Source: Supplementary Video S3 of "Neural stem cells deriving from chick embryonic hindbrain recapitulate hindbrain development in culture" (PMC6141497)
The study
The authors dissect hindbrains from chick embryos at stage 18 HH (about 3.5 days of incubation), dissociate them into single cells and grow them in culture. They test growth conditions and use live imaging and marker staining to study the cells and the floating multicellular clusters (spheres) found in these cultures.

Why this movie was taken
It belongs to a set following cells in sparse cultures, seeded at 100 cells/ml and filmed from one day later for up to 18 h. The view is a single transmitted-light, greyscale panel of apparently unlabelled cells; no fluorescent marker is described for this experiment. The red circle is an annotation added by the authors, not a signal. The methods give a 10x objective and one image every 5 min; the interval and total time of this particular clip are not stated, and no clock or scale bar is seen in the first and last frames.

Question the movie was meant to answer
How do single cells and cell clusters behave over time in a sparse hindbrain culture, especially in the circled area?

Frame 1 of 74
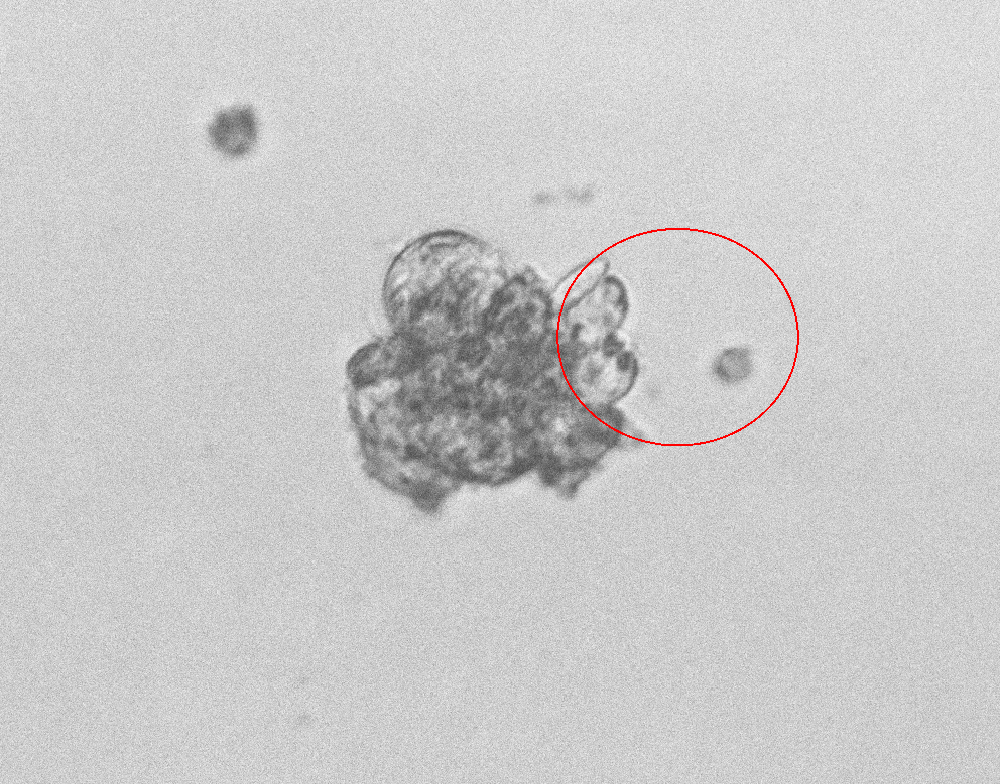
The chick hindbrain progenitors in this culture came from a neuroepithelium, where cells adhere through cadherin junctions, keep an apical-basal polarity and divide at the ventricular surface. Dissociation strips away that tissue context. In other neural cultures, the cells that survive in suspension can rebuild multicellular spheres in two ways: one founder divides and its daughters stay attached, or separate cells and clusters meet and adhere. Sparse seeding is meant to favour the first route, so the movie tests whether a sphere stays isolated or still takes in its neighbours.

At the start, the cells already form an irregular, lobed cluster, about seven cell diameters across and dense enough at its core to block much of the light. That is room for well over a hundred cells. Chick neural tube progenitors of similar stage take about 12 h per cycle (PMC6051746), so one founder could hardly make it in the day since seeding; it probably began by aggregation or as an undissociated fragment. Its uneven outline fits parts not yet rounded into one smooth sphere. Clear, thin-walled domes bulge from its upper edge and from the side facing the circled area. They are probably fluid-filled, cyst-like pockets bounded by a cell layer, but swollen blebs of stressed cells could look similar. Inside the circle, a small rounded body, probably a single cell, lies a few cell diameters from these domes with no visible contact; another lies farther off. Both are slightly blurred, so they may sit at a different depth from the cluster.

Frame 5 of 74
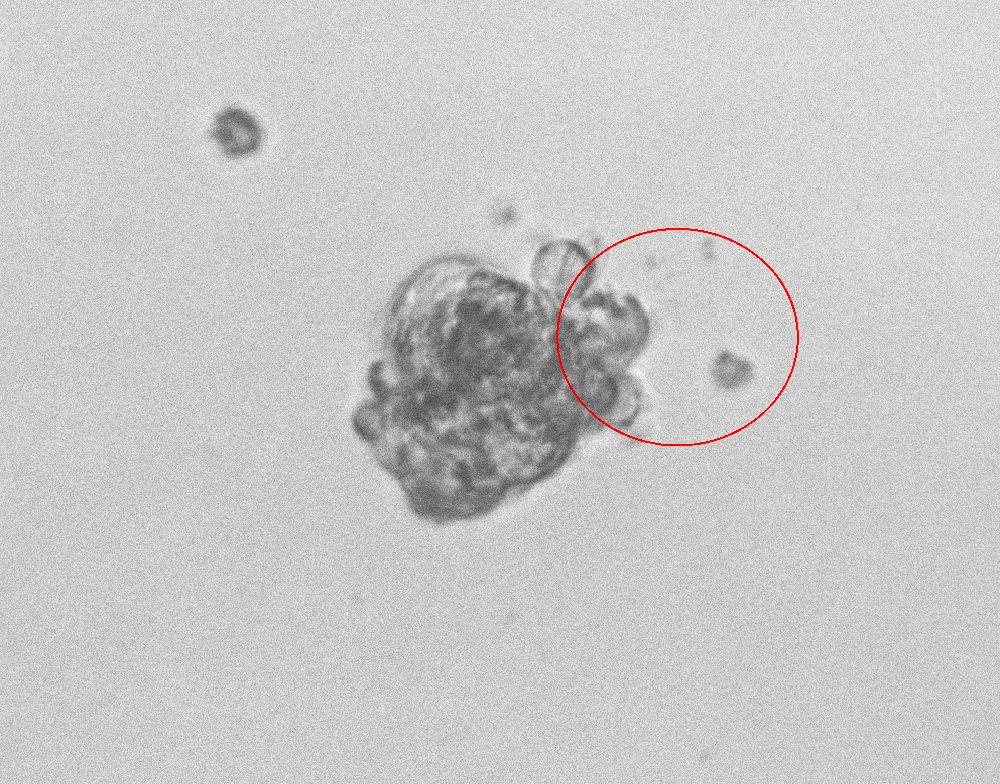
The cluster is turning and tilting as a largely connected body, probably rolling in suspension, so most of its new outline comes from another face coming into view. The lobe opposite the circle moves down, while the domes facing the circle shift upward together. The large upper dome is increasingly overlapped by dense cells, as expected if it tilts. If the 5 min interval applies, about 20 min passed, too short for division to account for this change.

The lone cell in the circle and the more distant one barely move, so strong bulk flow is unlikely. Local flow, uneven weight, or forces from the cluster's own cells (contractile or ciliary) could turn it; nothing here separates these.

The clear domes remain attached and rounded, though one now stands out on a narrower base. Their persistence fits stable fluid-filled pockets better than short-lived blebs, but does not exclude swelling of damaged cells. The lone cell has not made contact, so there is no recruitment yet.

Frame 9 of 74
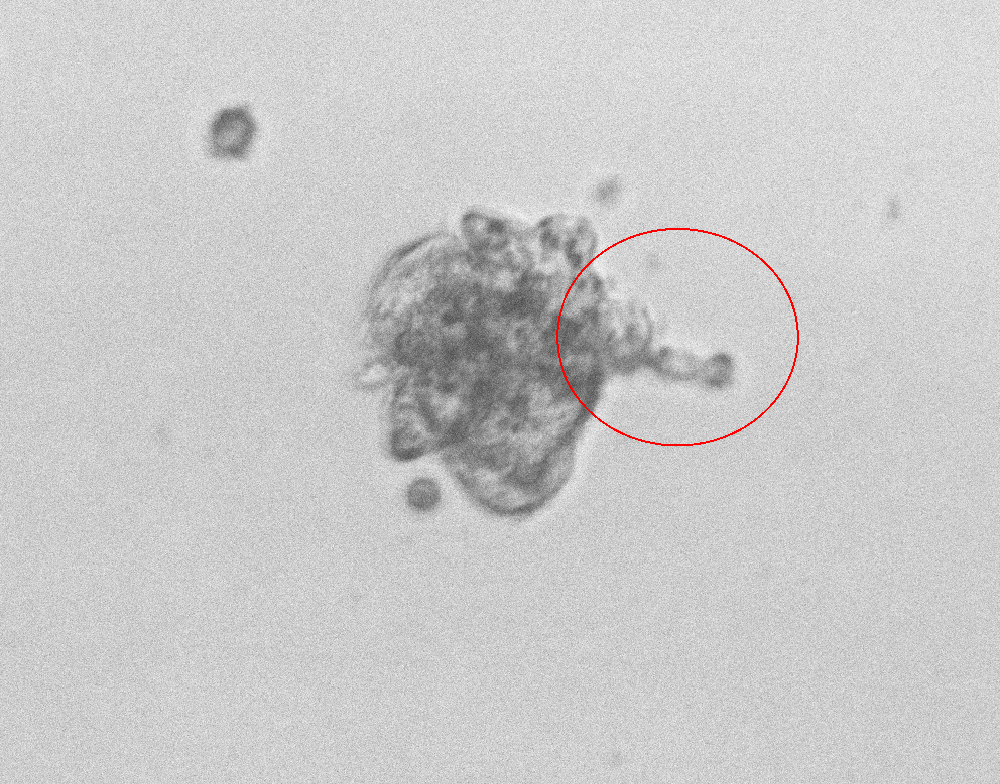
The cluster now reaches the circled cell, mainly by extending toward it. A short chain of small rounded cells projects from the cluster's flank, and its end closes the gap to the lone cell, which stays almost still and shifts slightly inward only as they meet. The chain probably swung into view as the cluster turned, though cells crawling or being pushed outward could add to it. Cadherins on the exposed surfaces could then bind. Adhesion is not shown yet, since the two could simply overlap in depth; the test is whether the cell follows the cluster's next movement.

The cluster keeps turning, bringing a broad, thin-walled lobe into view on its lower side as the domes facing the circle lose their clear outlines. A round cell at its lower edge stays put as the cluster turns away, leaving a gap. It was either weakly attached and shed, or only overlapped, so contact need not mean lasting capture.

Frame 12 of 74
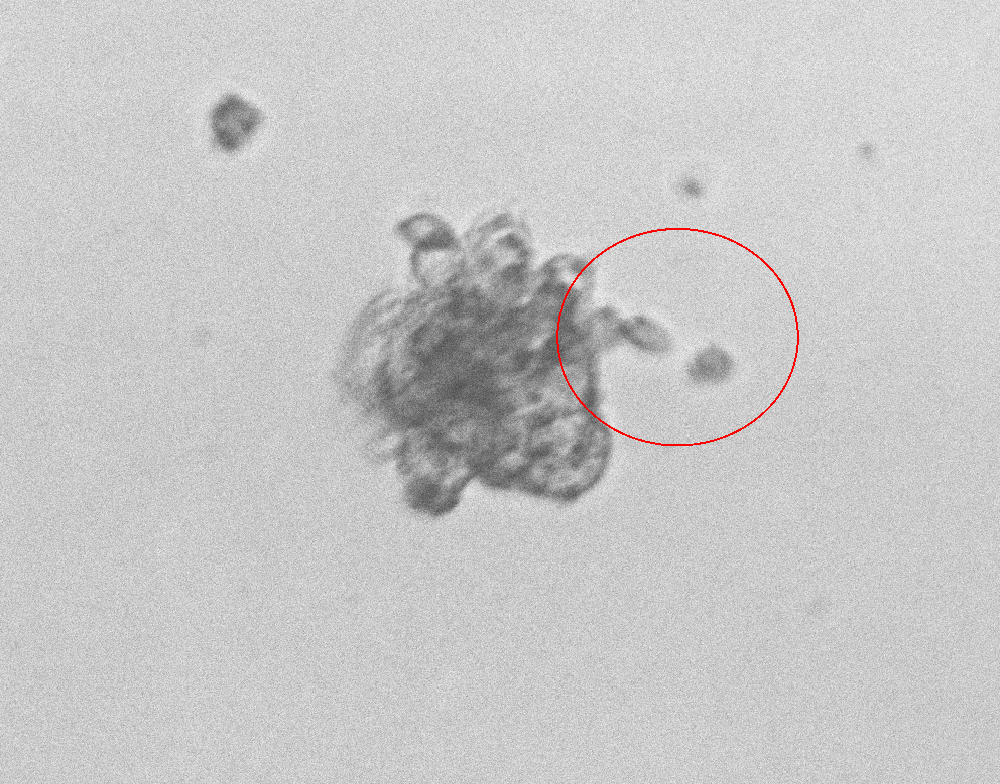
The first encounter between the cluster and the circled cell does not hold. One interval after they meet, a thin bridge still joins the chain's end to the lone cell; then the chain of small cells swings up and away with the cluster, the bridge is no longer seen and a clear gap opens. The lone cell stays nearly where it was, so no strong pull reached it. In other neural stem cells, about 5 s of contact is usually enough for lasting adhesion, through membranes or thin filopodia (PMC3367915). Parting after minutes therefore suggests contact only by a fine process, partial overlap in depth, or surfaces still poor in adhesion molecules. The chain stays attached at its base, so its own links are stronger than any link to the newcomer.

The cluster keeps rolling in the same sense as before: the upper domes move away from the circle while the broad lower lobe swings toward it. One dome now carries a second rounded body on its tip, more likely exposed by the turn than newly grown.

The round cell I described as left behind now meets a descending lobe and appears joined to it, so shedding is less certain. It barely moved, so the cluster came to it; overlap remains possible until they move together.

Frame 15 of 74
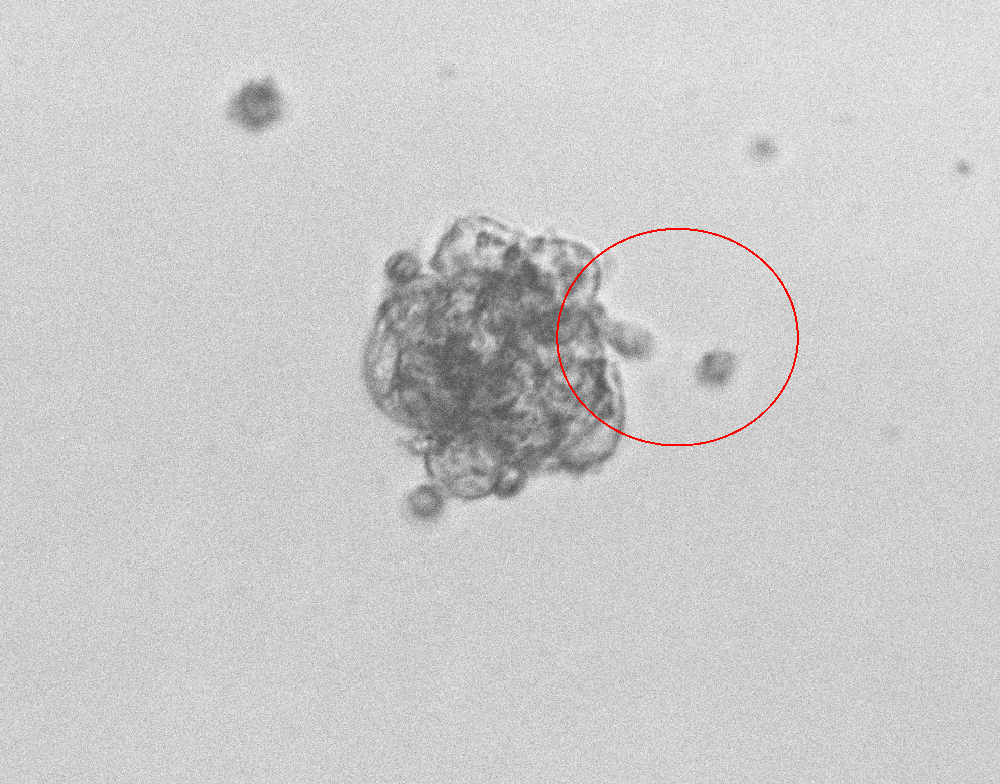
The cluster rolls on in the same sense for two more intervals, by about 25-30°, and then starts to turn back, while the circled cell stays put, so they remain separate. The dome that carried a second body on its tip swings down the far flank as that body resolves into a small round cell riding with the cluster. The lower lobe facing the circle rises, consistent with the same rotation. The chain stays attached but looks shorter and blurred, probably because it tilts out of the focal plane rather than retracts. Small bodies farther out drift away from the cluster, so gentle local flow may help turn it; the nearly fixed circled cell may rest on the dish.

I should correct my last note: the apparent union at the lower edge was two overlapping cells. They separated, one travelling with the clear lobe and the other staying almost still. Shared movement supports adhesion for the first; the second shows no capture, although the lobe now comes near it again. Broad, thin-walled pockets now ring much of the cluster, further supporting cysts over brief blebs.

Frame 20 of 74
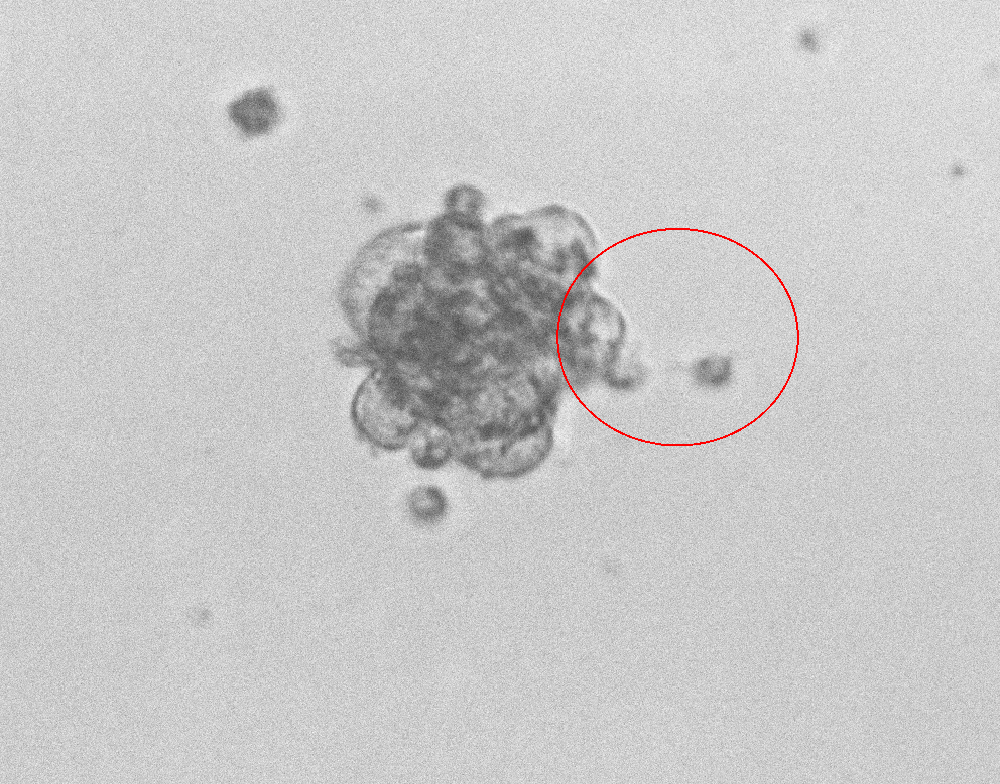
The cluster has reversed its roll. The lobes nearest the circle, which had been rising, now sink, while the far flank climbs. Its parts keep their order, so it still turns as one cohesive body, through about 50° at roughly 10° per interval, before pausing in the last interval. A reversal argues against steady one-way drive, such as coordinated ciliary beating. It fits better with changing local flow, uneven weight or irregular contractions, which these frames cannot separate.

The turn also tests adhesion. A small round cell rides from the far flank to the top on another rounded cell, and the companion of the lower clear lobe travels with it. Both are therefore probably held by cell-cell junctions. The round cell below stays put as that lobe leaves, so its renewed approach led to no capture.

The chain swings down level with the circled cell, and its end cell blurs at the cluster's edge. A gap remains, but at the end of the interval a fine strand reaches from the lone cell toward that end cell. It could be a thin process or matrix, seen only when it lies in focus. A broad clear pocket now bulges on the far upper flank, probably exposed by tilting, though swelling is possible.

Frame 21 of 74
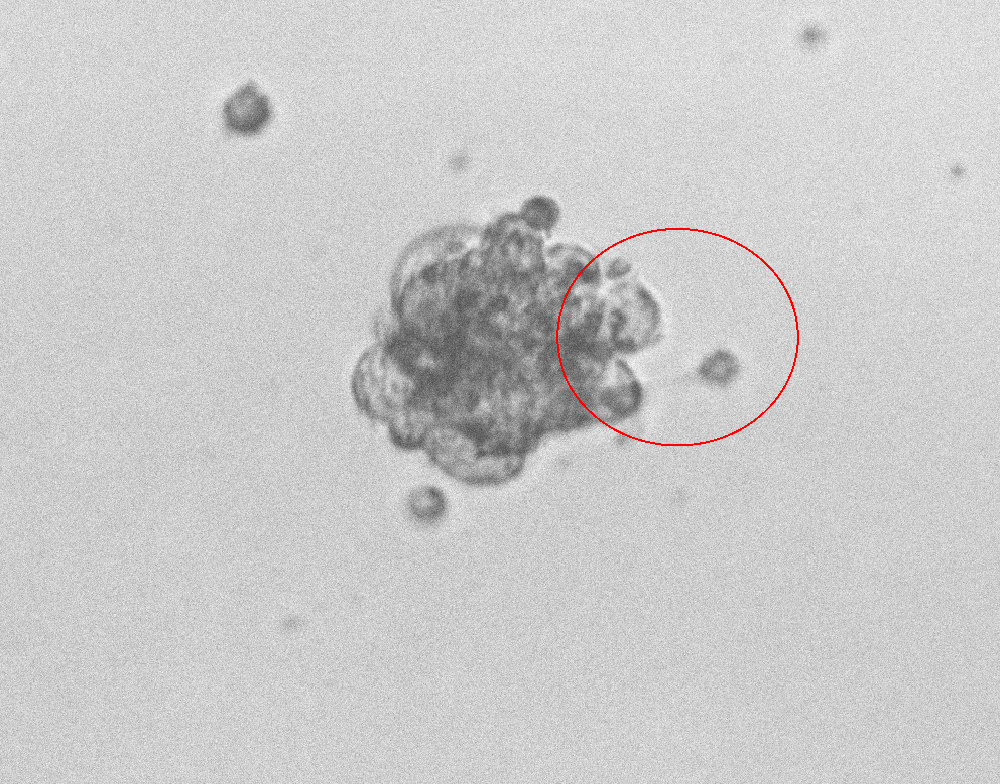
After its pause, the cluster makes another quick turn in the same reversed sense, more than 20° in one interval, so its roll comes in bursts rather than settling after the reversal. The upper lobes swing toward the circle and the nearer ones sink, while the lower clear lobe climbs the far flank. The whole body also shifts slightly toward the circle. Several tiny bodies, if correctly matched between frames, drift that way too and much farther, which favours uneven local flow over cilia or contraction, though it does not exclude them.

Attachment again holds: the small cell at the top and the companion of the clear lobe both travel with their neighbours, probably through cell-cell junctions. The round cell below stays put, uncaptured.

The chain is hard to follow: a rounded lobe swings into its place facing the circled cell, with a dark body at its lower edge that could be the chain's end cell. The lone cell barely moves. The fine strand persists from it and now slants down toward that dark body, so its far end follows the cluster's edge. That fits a thin process or a matrix strand spanning the gap, but no pull shows, so recruitment remains unproven.

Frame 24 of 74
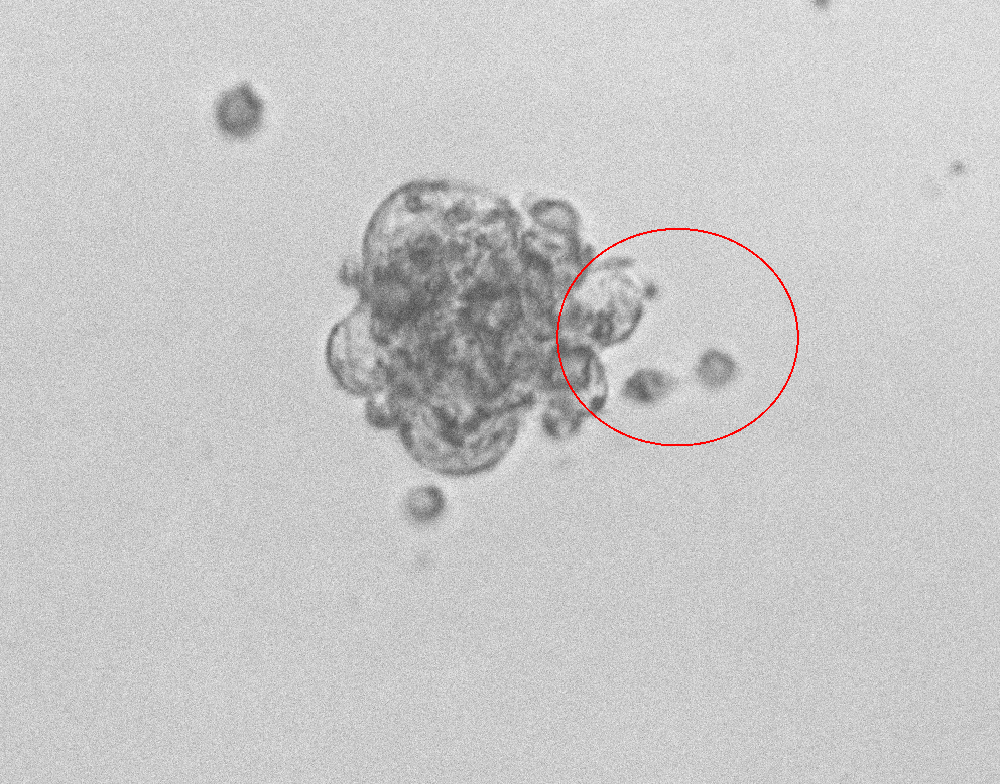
A small cell separates from the cluster's edge in the circle and now lies between it and the lone cell. It is probably the chain's end cell: a blurred body stays at that part of the edge in each step, and the strand from the lone cell keeps pointing to it. The cell holds nearly the same place while the cluster tilts and shifts away, so any bond to the cluster was weak, or the two only overlapped in depth. Its body is drawn out toward the lone cell, with a faint strand still bridging them, and the lone cell briefly looked pointed toward it too. The strand thus probably joins two small cells rather than cell and cluster, as a thin process or matrix, though neither has clearly moved toward the other. In other neural stem cells, such filopodial bridges can hold cells together before their membranes touch (PMC3367915).

The cluster's in-plane turn has mostly given way to tilting, which replaces the small cell at its top with clear lobes. The far upper pocket bulges more, mostly in the last interval; such an abrupt change favours a new viewing angle over fluid swelling.

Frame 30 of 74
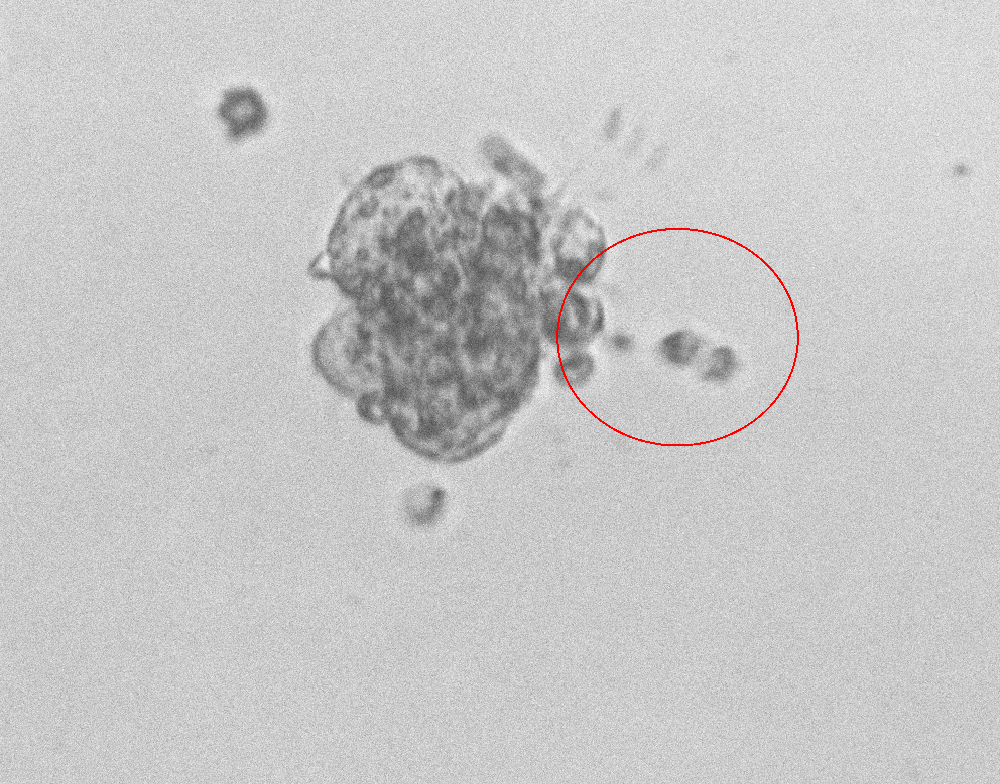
The two small cells in the circle now come together as a pair, the first gain in contact here that lasts. The cell left at the cluster's edge moves toward the lone cell, fastest at first, and their centres close from nearly two cell diameters to about one, so they nearly touch or overlap. It stays on the cluster's side of the lone cell but swings from slightly below it to slightly above. Because the lone cell barely moves and the cluster shifts the opposite way, shared drift is unlikely. Active crawling or shortening of the faint strand between them could bring them together, and cadherins may then hold them. A new division does not explain this pair, since the two began apart.

The cluster thus fails to recruit the lone cell and probably loses a neighbour to it. Its lobes facing the circle rise while the far flank changes little, so it probably tilts rather than spins in plane. Fine strands and streaked bodies appear at its upper edge; some may be processes or sticky matrix, others fast-drifting bodies blurred by motion. Another small body now lies between cluster and pair, its attachment unclear. The uncaptured round cell below grows paler, its dark material shrinking to a crescent on one side, which suggests it is swelling or losing its contents.

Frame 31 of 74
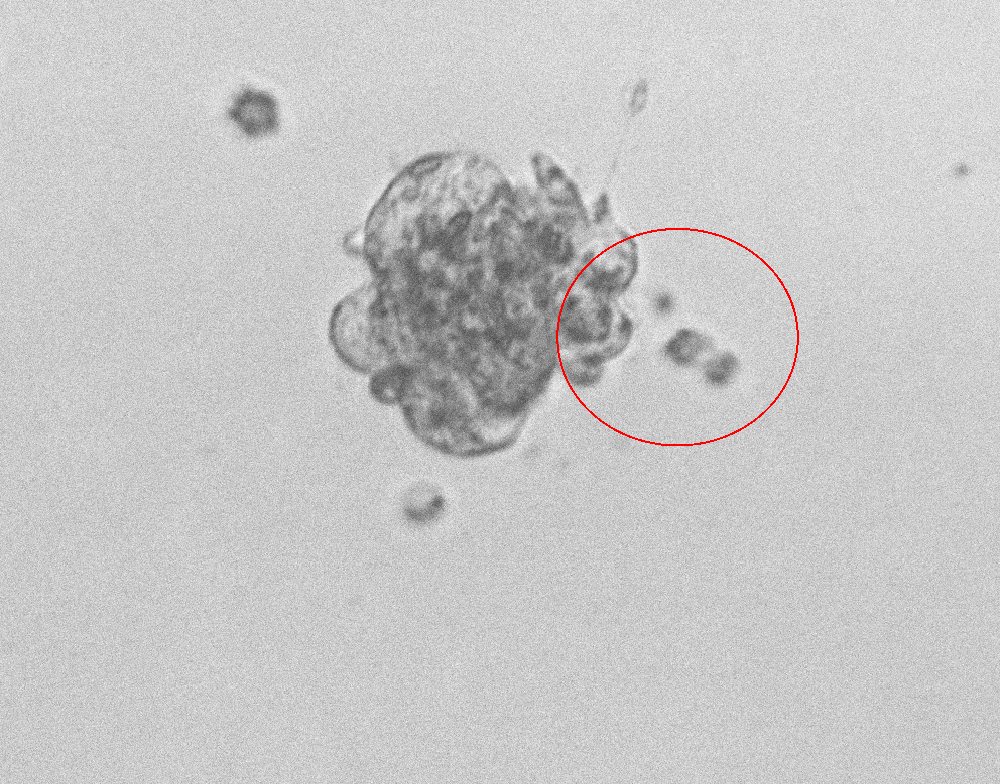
The cluster turns again in its burst-like way and shifts toward the circled pair without reaching it. Its far flank rises, its top swings toward the circle and the nearer clear dome sinks, so in-plane turning has resumed after the tilting. The companion of the lower clear lobe rides along, again supporting firm adhesion. The upper-left free body drifts the same way, but less, so flow may contribute to the shift.

The pair keeps its spacing and barely moves, as does the round cell below. The two cells may be bound to each other or anchored to the dish, but neither is drawn toward the cluster. The small body between cluster and pair moves up and ahead of the cluster, so it is probably loose and swept along or pushed.

At the upper edge, a fine strand now links the cluster to a small elongated body, so at least one streaked body I thought might be drifting may be tethered. The strand could be a cell process or sticky matrix. The elongated lobe beside it sharpens, probably tilting into focus rather than growing.

